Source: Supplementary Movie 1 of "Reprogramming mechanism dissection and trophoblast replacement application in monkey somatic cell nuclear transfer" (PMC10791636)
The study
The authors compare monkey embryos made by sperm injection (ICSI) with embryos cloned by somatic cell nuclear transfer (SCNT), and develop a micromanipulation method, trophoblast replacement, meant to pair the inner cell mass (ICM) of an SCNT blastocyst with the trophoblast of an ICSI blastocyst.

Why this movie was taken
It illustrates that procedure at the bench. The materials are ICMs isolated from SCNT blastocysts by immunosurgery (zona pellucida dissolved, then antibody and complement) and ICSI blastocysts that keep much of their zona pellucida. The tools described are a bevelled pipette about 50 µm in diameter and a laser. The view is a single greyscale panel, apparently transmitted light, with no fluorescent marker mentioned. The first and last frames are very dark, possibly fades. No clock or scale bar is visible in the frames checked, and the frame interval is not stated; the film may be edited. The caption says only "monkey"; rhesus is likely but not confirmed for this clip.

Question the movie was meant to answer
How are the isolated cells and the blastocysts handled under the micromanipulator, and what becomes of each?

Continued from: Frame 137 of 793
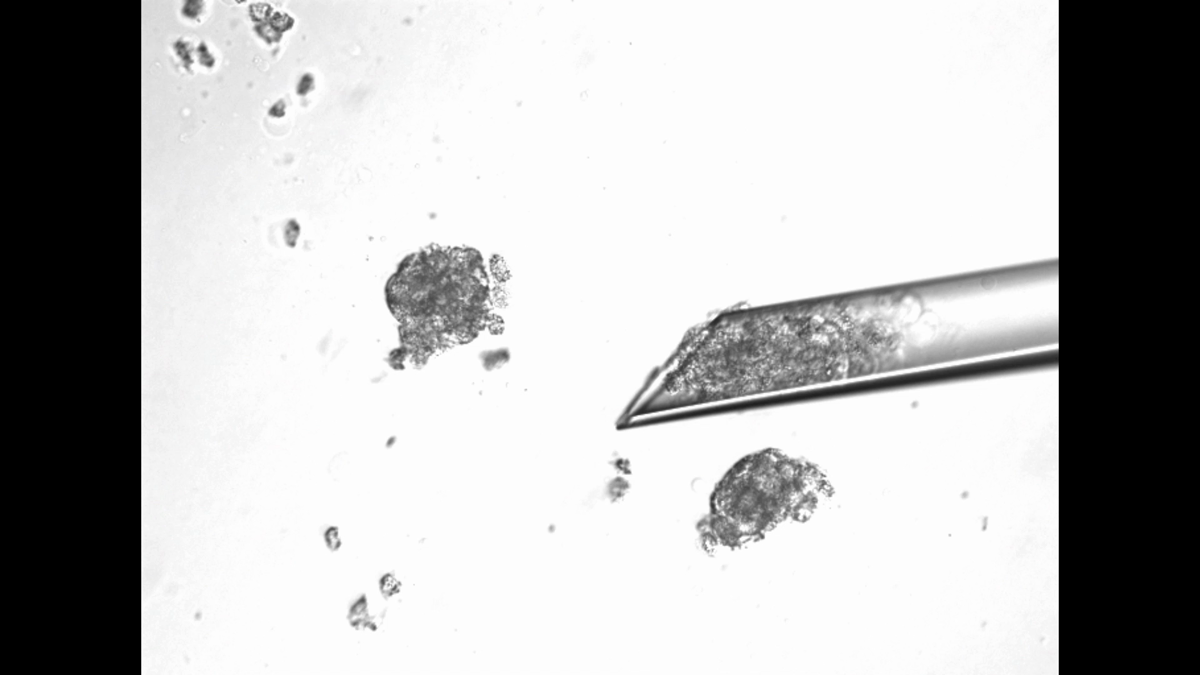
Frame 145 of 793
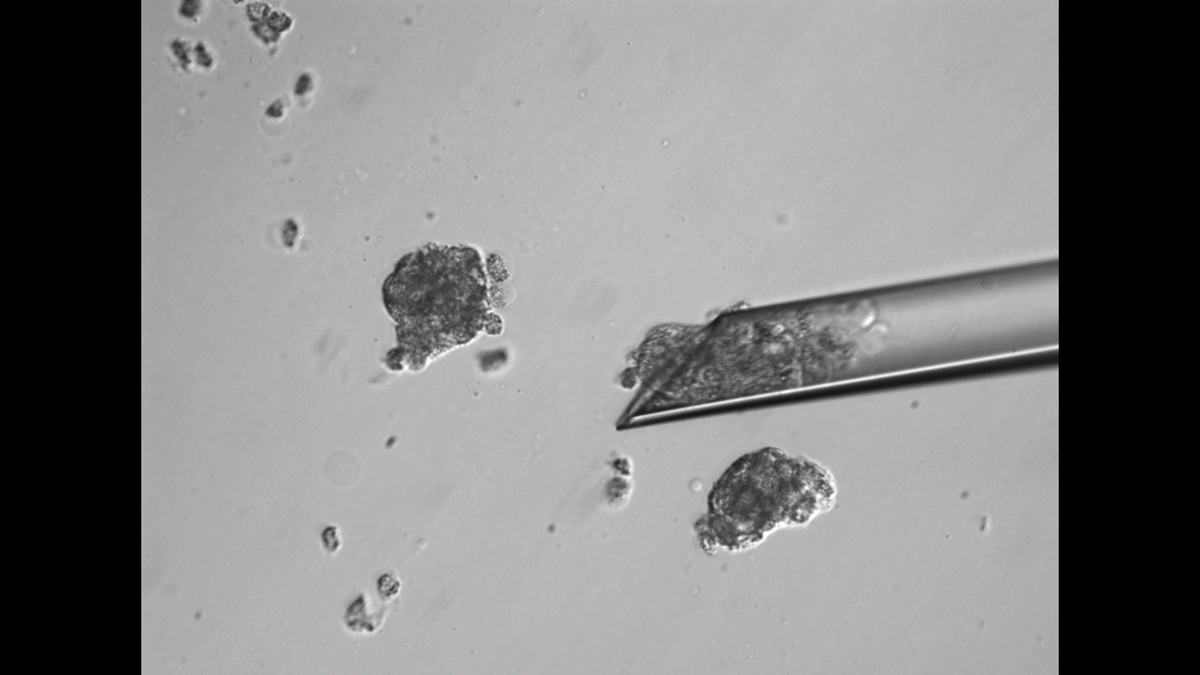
The retained, probable ICM tissue is now being pushed out of the pipette. Its front has emerged past the bevel as a rounded bulge carrying a small dark cell. The seam between dense tissue and the paler trailing cells moved toward the mouth with it, as did the spheres behind. That shared shift fits outward pressure better than the recoil I suggested earlier, when the rear barely moved. Cell adhesion and confinement by the glass probably keep the plug together. The neighbouring clumps stay put, so any outflow reaching them is weak.

The dimmer light also corrects my last note: glare had exaggerated the clumps' ragged edges and hidden pale cells. Both outlines look smoother, one clump carries several rounded cells or blebs, and a faint probable ghost lies nearby. They look less torn, but not fully cleaned. Whether the emerging piece will recover a compact shape is still unseen.

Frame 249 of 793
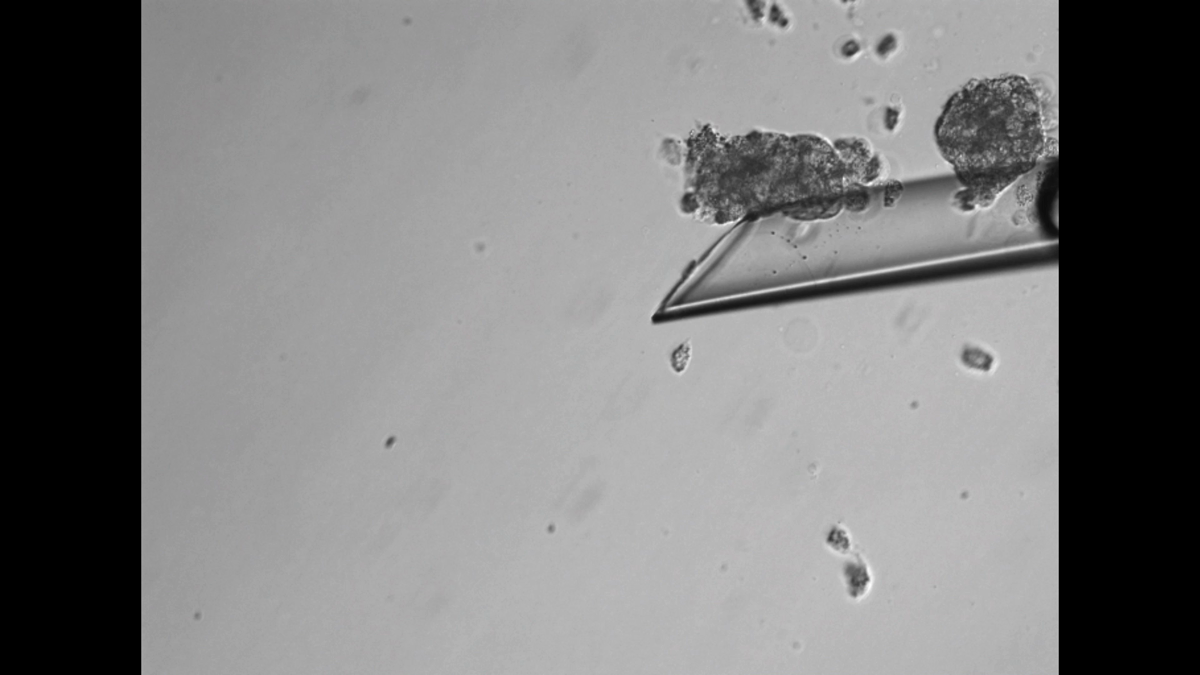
The isolated tissue, probably mostly ICM, is being washed through the pipette repeatedly: it is pushed out, drawn deep inside, pushed out again, drawn back a second time and finally released. Such passage through a 50–60 µm pipette is a standard way to remove complement-disrupted trophoblast in mouse (PMC1479373), so I softened the stripping idea too far. On the second intake, pale ghosts and a small tuft of cells stay outside at the bevel while the denser tissue goes in, and little of that tuft accompanies the tip when the dish next moves. Shear probably removes perforated trophoblast cells first, since they no longer have a working cytoskeleton to anchor their junctions, while the remaining tissue survives each pass as one piece.

The freed tissue turned at the mouth and now lies beside the empty pipette. It remains elongated, about as wide as the bore and roughly two and a half times as long, so the squeezed cells have not yet pulled the mass back into a compact shape. Slow relaxation or rearranged cell contacts could explain this, even in living tissue. Rounded cells still cling to both ends: cleaning is incomplete, or some ICM cells have been loosened. Viability remains untested.

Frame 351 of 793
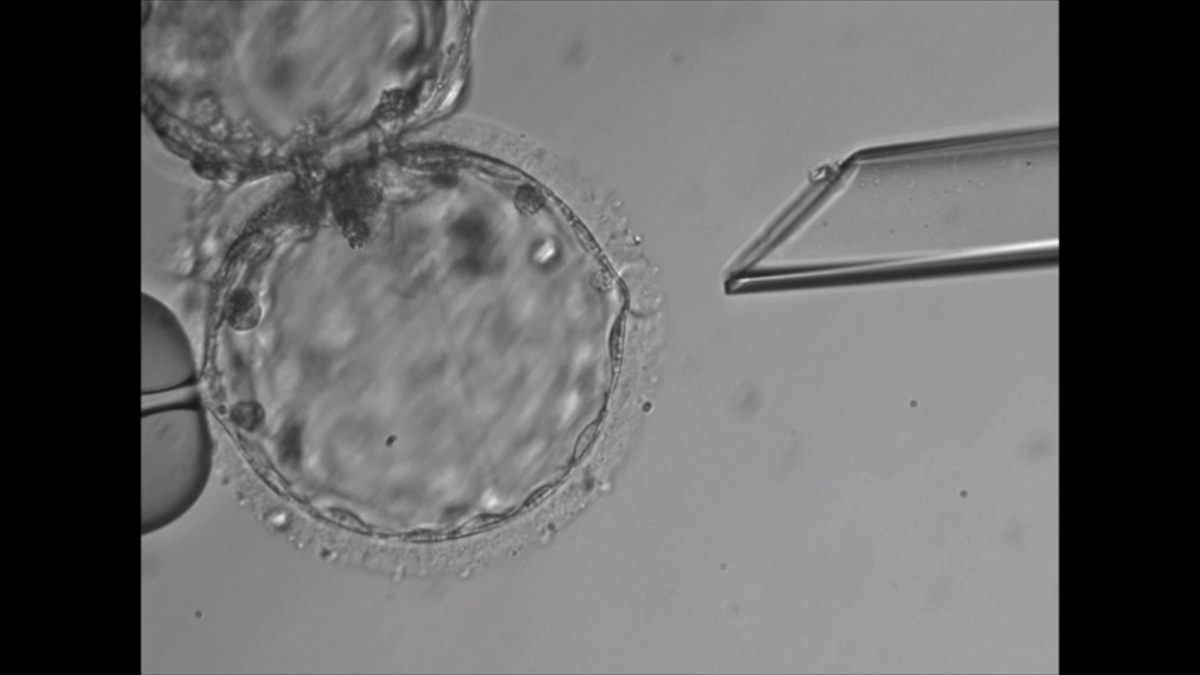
The probable recipient, an ICSI blastocyst, now replaces the ICMs after a cross-dissolve, and the zona over one patch of its trophoblast has just been opened. A thin, taut epithelium of lens-shaped flattened cells encloses a large cavity inside a thick, grainy zona; junctions and pumped fluid normally maintain that tension. This sheet is the opposite of the ballooned ghosts around the ICMs, which supports reading those as lysed trophoblast.

The holding pipette first moves the embryo into place. Then, within one step between stills, a channel with sharp edges crosses the zona facing the bevelled pipette, and the epithelium beneath kinks outward into it. The bevelled pipette never touches it, so a laser pulse is likely: local heating would dissolve the zona. The kinked epithelium still looks continuous, and its outward bulge suggests that cavity pressure is pushing it through the gap. The cavity has not visibly collapsed, so the trophoblast barrier has probably not yet been fully breached, although a small leak would not show.

A dark clump sits at a narrow neck joining a second vesicle. This could be the recipient's ICM caught in a hatching embryo, though two touching blastocysts could look similar. No donor tissue lies in the visible part of the bevelled pipette.

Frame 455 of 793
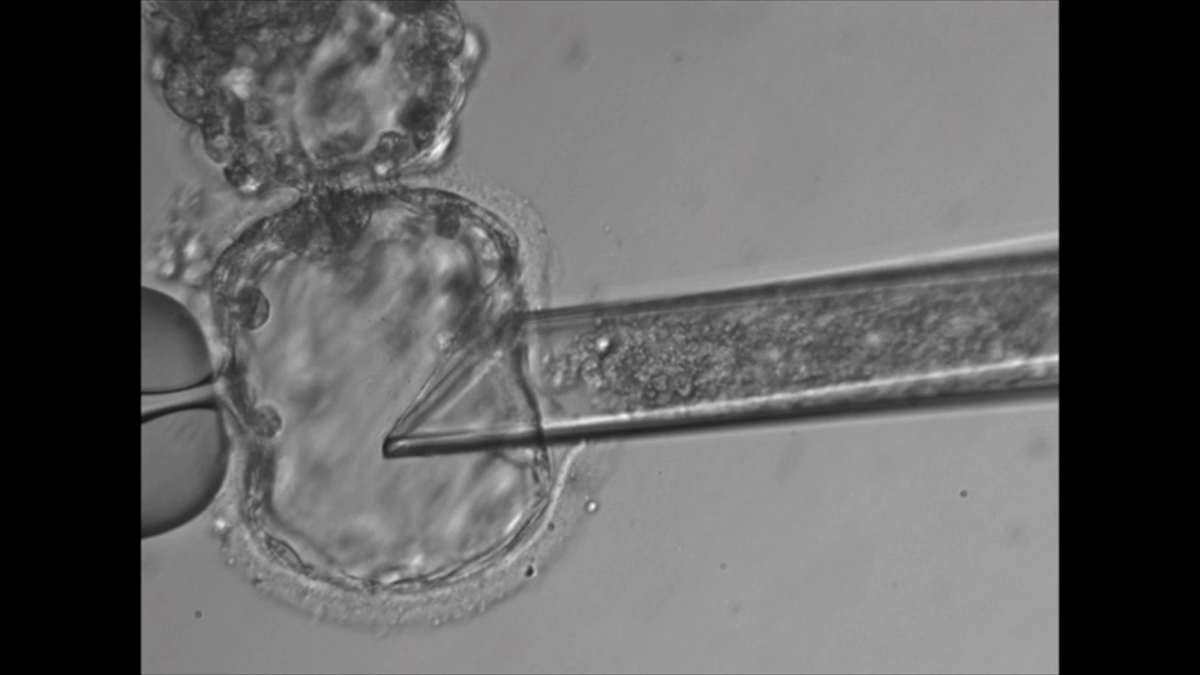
The donor tissue is now inside the recipient's outline but still in the glass. Before the tip arrives, the epithelium balloons into the zona gap as a small arch, then flattens and turns granular while the gap widens, probably under further laser pulses. The tip then dents this weakened patch and folds the trophoblast inward, so the hole did not open freely under pressure. It backs out once and re-enters; later the whole bevel lies in the cavity, with the wall running across the shaft. The epithelium has probably torn or stretched around it, although a fold passing above or below the glass could look similar.

The probable ICM plug comes into view from farther up the pipette, backs up slightly, then advances close to the wall. It is long, perhaps more than one ICM, and has loose rounded cells at its front.

The second vesicle begins to buckle and thicken as the arch appears, before any contact, while the zona-enclosed cavity keeps almost the same diameter. This favours one hatching embryo: fluid may drain through the neck and breach, letting the unsupported part recoil. A separate, contracting blastocyst remains possible. The vesicle's dense mass could include the recipient's ICM, so the clump at the neck is a less certain candidate than I implied.

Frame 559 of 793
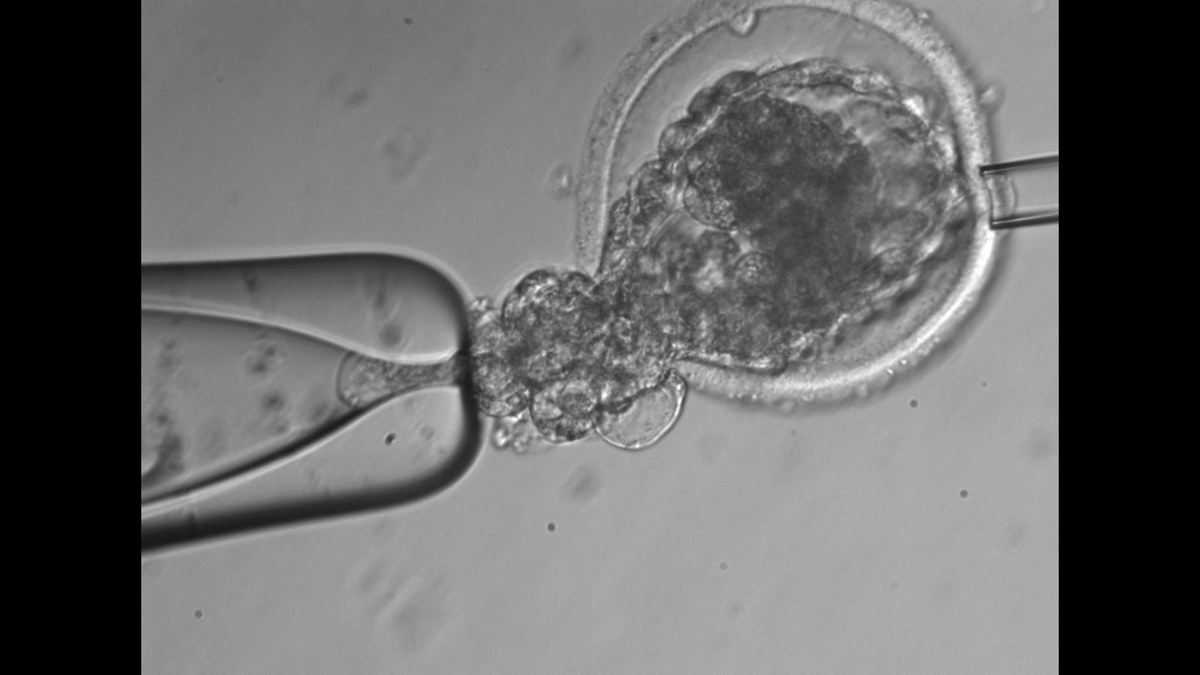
The donor tissue, probably mostly ICM, is now lodged in the recipient's cavity. It leaves the pipette as one long, rod-like piece and reaches the far wall. On release it shortens by roughly a quarter and becomes slightly thicker, which suggests that tissue drawn out by the glass partly recoils. The tip withdraws and the rod stays behind, its near end close to the breach. The tip then re-enters, and the rod lies crosswise against the far wall as the embryo is pushed aside and deformed. Being confined by that wall argues against my earlier alternative that the glass lay above or below the embryo. Adhesion holds the piece together, but integration would require slower attachment, which isn't shown.

A cross-dissolve begins with the tip still inside, so its final exit is not shown. A contracted embryo appears, with a dense mass and wrinkled, lumpy outer cells well inside a wide zona. Loss of cavity fluid would let the epithelium recoil this way. It may be the reconstructed embryo later, so the mass could be donor ICM, but identity isn't shown.

Cells protrude through a gap in the zona. The holding pipette grips them and pulls back while a second pipette steadies the zona; the protruding tissue stretches without parting, so its junctions bear load. The operator is probably preparing to remove this portion, which may contain the recipient's own ICM.

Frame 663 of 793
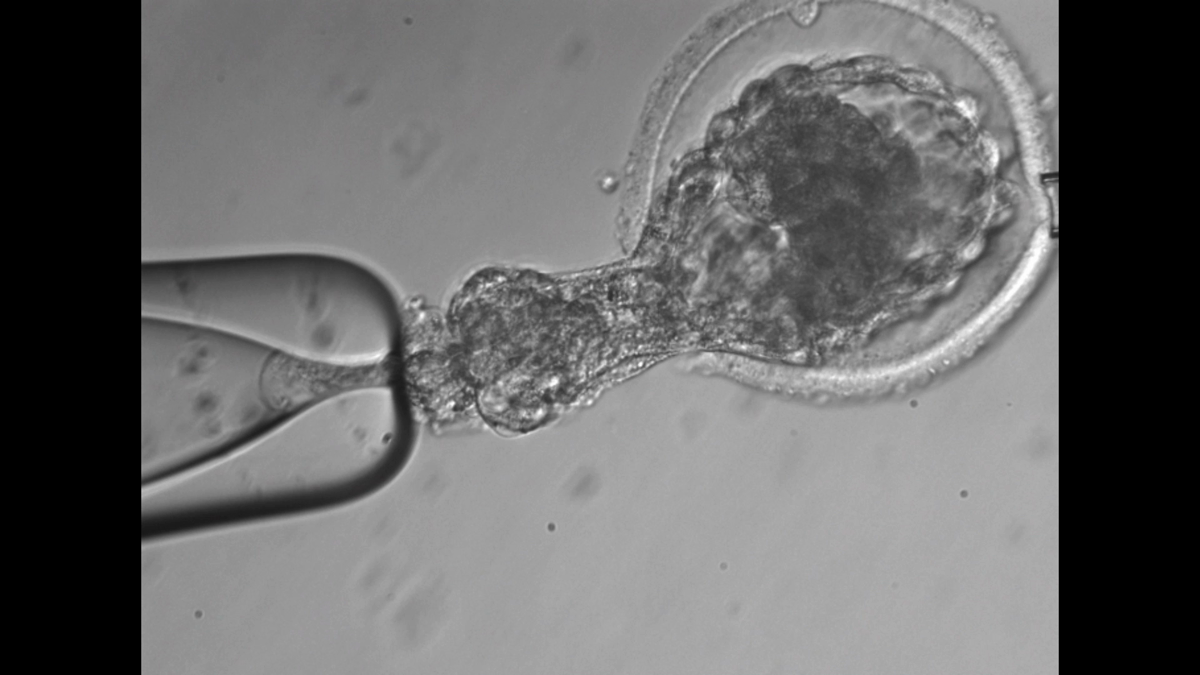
The protruding tissue is being drawn into a taut neck, and its cells still hold together. At first the assembly mostly shifts as a unit. The two pipettes then move steadily apart, the zona following the smaller one, so that pipette probably grips the zona by suction and pulls, rather than just steadying it as I noted.

Strain concentrates where the tissue leaves the zona gap. The neck lengthens, its edges straighten, and a balloon-like cell or blister there flattens into a thin band. The plug in the holding pipette barely changes, so stretching, not further aspiration, explains the lengthening. Junctions and linked actin probably carry the load; whether the stretch is elastic can't be told until tension is released. By the end the neck's middle turns coarse and granular with paler lanes, so cells there are thinning or already damaged, though no open gap is seen.

The dense mass, possibly donor ICM, stays inside the zona. On the far side the zona is drawn into a point away from the embryo, and fine lines now span the widened space. Holding a blastocyst between two pipettes under tension and cutting it with laser pulses is an established way to divide one in mouse (PMC1479373), so a laser cut is probably intended or just beginning here.

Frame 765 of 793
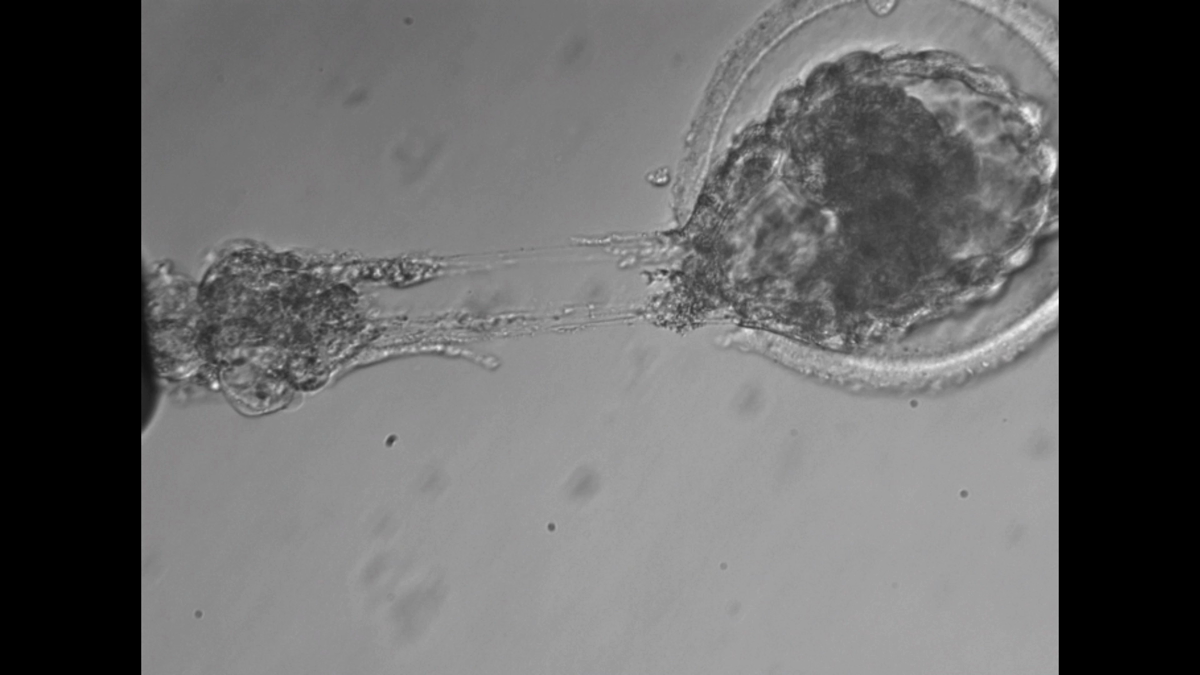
The tissue neck is now failing, and the protruding portion is almost cut away from the embryo. Its middle opens first, leaving ragged, granular stumps and two side bundles, which the separating pipettes draw into long, thin strands. Laser pulses probably weakened the neck, since failure began inside it and the stumps look like spilled or coagulated cytoplasm, but no pulse is visible and tearing alone could do this. Trophoblast is known to be rich in keratin, so the beaded strands may be membrane tubes with cytoskeleton inside.

Late on, one lower strand breaks. Its free end curves away but stays long instead of springing back to the plug, so much of the stretch looks viscous or permanent, at least over this short time.

Through all this the dense mass, possibly donor ICM, stays inside the zona and little changed, so the damage is mostly local. A few strands still bridge the gap, so separation is incomplete, and whether the torn trophoblast reseals is not shown.

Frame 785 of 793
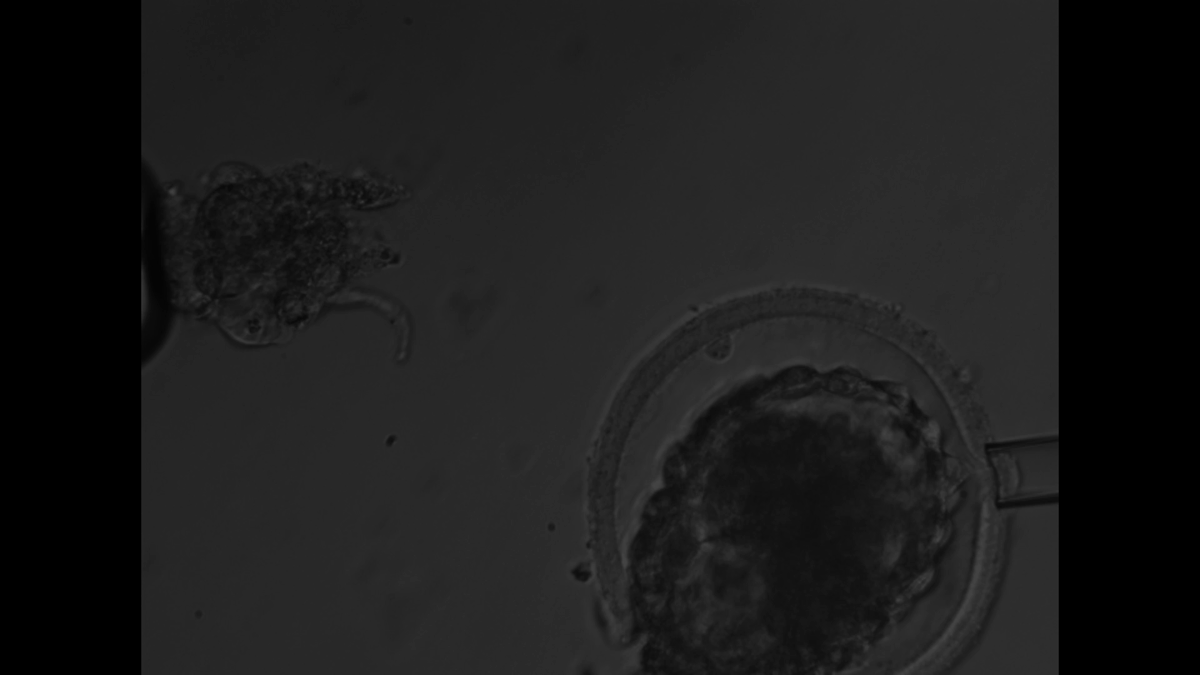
The protruding portion is now fully severed, and the reconstructed embryo, if this is the one, stays inside its zona. The strands thin and break into beaded fragments, with one fine upper strand lasting longest; its final break falls between two stills, as the severed piece leaves the view, and is not itself seen. With the load gone, the embryo's body changes from a teardrop to a rounder mass, and its outer cells bulge individually. That partly answers the earlier question about elasticity: the bulk tissue recoils, probably through cortical actin tension and cell adhesion, though changed focus and a slight turn of the embryo may exaggerate the rounding. The broken strand on the discarded piece stays long and curls, so its stretch was largely permanent.

Part of the zona is drawn into the smaller pipette's mouth, supporting suction as its grip. Torn tissue trails from the zona gap, and the cavity has not visibly refilled. Re-expansion would need a resealed, pumping trophoblast; neither that, nor viability, nor whose ICM was removed is shown before the fade.

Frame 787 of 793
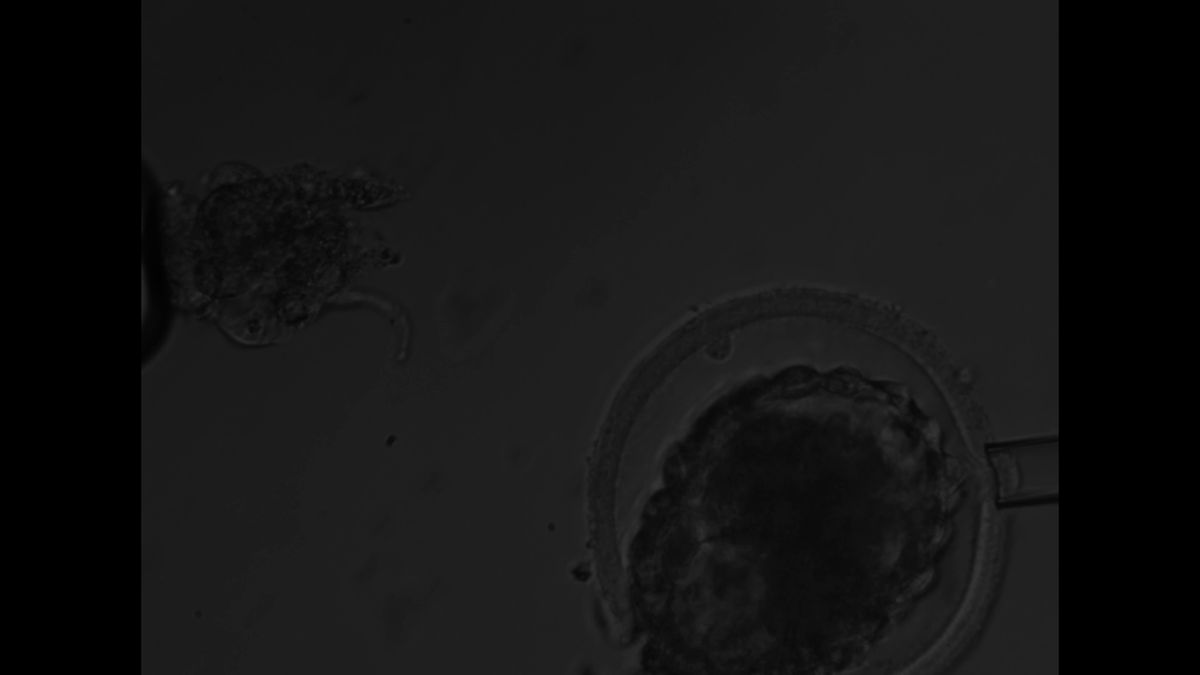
The embryo and the discarded tissue cannot be followed here, because one still picture is held while the film fades out. Whether the recoil I described has finished is therefore unknown.

The brightened view makes one detail clear: fine lines run between the embryo's outer cells and the zona where suction pinches it, like those that spanned the gap while the zona was being pulled. They could be thin trophoblast processes or retraction fibres still attached to the zona, which would mean that the contracted epithelium has not wholly let go, but creases in the pulled zona could look the same. Paler patches beside the dense mass may be thinner tissue or small pockets of remaining fluid; a held picture cannot show whether they are growing, so they are no evidence that the cavity is refilling.

